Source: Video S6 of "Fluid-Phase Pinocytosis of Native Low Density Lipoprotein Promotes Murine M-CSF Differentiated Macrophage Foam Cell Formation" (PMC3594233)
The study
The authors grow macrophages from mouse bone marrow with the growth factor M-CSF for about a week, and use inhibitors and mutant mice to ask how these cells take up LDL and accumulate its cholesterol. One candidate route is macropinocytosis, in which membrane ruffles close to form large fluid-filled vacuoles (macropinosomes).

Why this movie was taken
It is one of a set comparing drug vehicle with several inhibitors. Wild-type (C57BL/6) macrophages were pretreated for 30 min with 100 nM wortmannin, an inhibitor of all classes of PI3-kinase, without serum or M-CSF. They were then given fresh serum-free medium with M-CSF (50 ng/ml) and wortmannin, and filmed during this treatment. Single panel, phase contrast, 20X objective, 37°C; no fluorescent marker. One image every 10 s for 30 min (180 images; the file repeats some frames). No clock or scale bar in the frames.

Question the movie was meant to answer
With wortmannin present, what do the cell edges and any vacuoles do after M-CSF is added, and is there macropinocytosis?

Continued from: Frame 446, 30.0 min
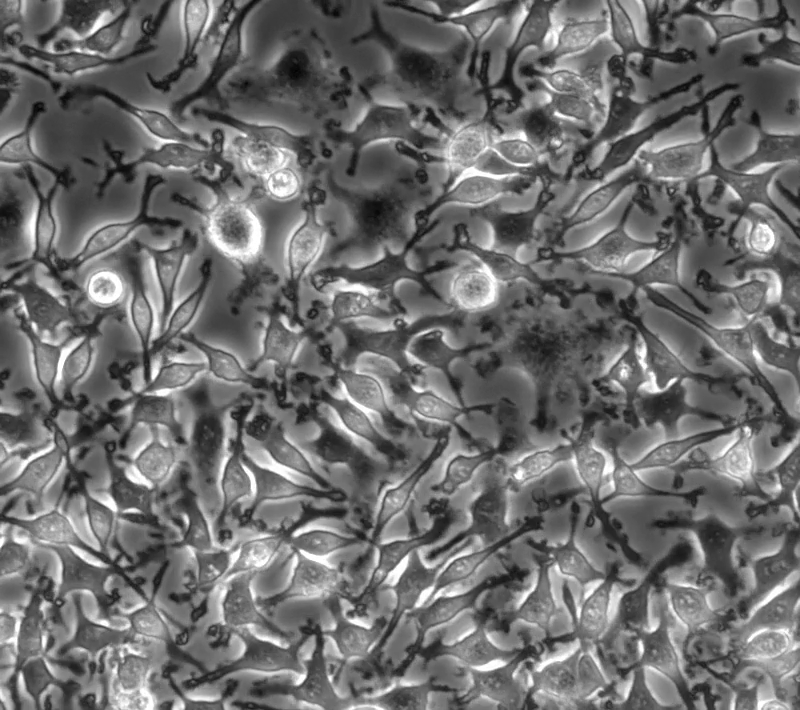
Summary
M-CSF, acting through CSF1R, normally drives actin-rich ruffles in macrophages, and some of these curl into cups and seal as macropinosomes. In other work, class I PI3-kinase supports closure and Vps34 supports vacuole maturation. Here, with wortmannin present, the macrophages ruffled from the first minutes to 30.0 min, mostly at process tips and margins, with individual folds turning over in about half a minute to a few minutes. Many curled into pale-centred loops, and most of these collapsed where they formed: a ring present at 21.7 min was gone ten seconds later. A few did better. A cup at one process tip (10.3 min) became a crisp round vacuole by 12.1-12.5 min, moved about three diameters toward the cell body by 14.7 min, and lasted to about 20 min. A handful of smaller round spots persisted for a few minutes in other cells, and one cell held a vacuole from the first image. Meanwhile single cells contracted, rounded, re-spread and, beside the gap, migrated, so motility and adhesion remained adjustable. The system therefore kept protruding membrane but retained fluid only rarely, probably because most cups failed to close or new vacuoles were lost early.

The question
Largely answered. Cell edges ruffle throughout, and macropinocytosis is strongly reduced but not absent: cells never fill with vacuoles (compare 0.0, 9.6, 17.7, 23.9 and 30.0 min), and only a handful of small durable ones appear. The companion vehicle movie shows what is missing. There, dozens of round, bright vacuoles are visible at any time, from the first image, while its edges change from image to image about as much as here; with cytochalasin D that change is less than half as large. The lack of vacuoles can therefore be linked to wortmannin, with the caution that the fields differ in cell density and shape. The ring lost just after 21.7 min is the best single evidence for failure at or near closure, and resembles macrophages given LY294002, in which fully rounded cups collapse back to the surface (PMC8355319). The movie cannot exclude small vesicles carrying LDL, because phase contrast shows neither sealing nor cargo. It has no pre-M-CSF baseline, so it cannot credit the ruffling to M-CSF, and wortmannin cannot separate the PI3-kinase classes.

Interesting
1. A few vacuoles form despite wortmannin. Residual PI3-kinase activity, decay of the drug or a PI3-kinase-independent route could explain them. The best vacuole, from 10.3 to about 20 min, is clear; the cause is a guess. Image a PIP3 biosensor with fluid-phase dextran and re-dose wortmannin.

2. Ruffles concentrate at process tips while shafts stay quiet. Local Rac activation may persist without PI3-kinase products, perhaps through Src-family kinases or phospholipase C. The pattern is clear, the mechanism a guess. Image Rac and PIP3 biosensors together, with and without M-CSF.

3. Single cells round and re-spread out of step. One elongated cell is compact at 17.7 and 23.9 min and broader again by 30.0, suggesting changing contractility. A polygonal cell that rounded by 25.1 min stays round, so mitosis or detachment is also possible. I am confident of the shape changes, not their cause. Test with Rho-kinase inhibition, a DNA dye and longer filming.

4. A few very flat, phase-dark cells stay spread throughout among the spindle cells. They could be a distinct activation or adhesion state, or multinucleated cells. Their persistence is clear, their identity unknown. Stain nuclei and macrophage markers, and compare dextran and LDL uptake per cell.

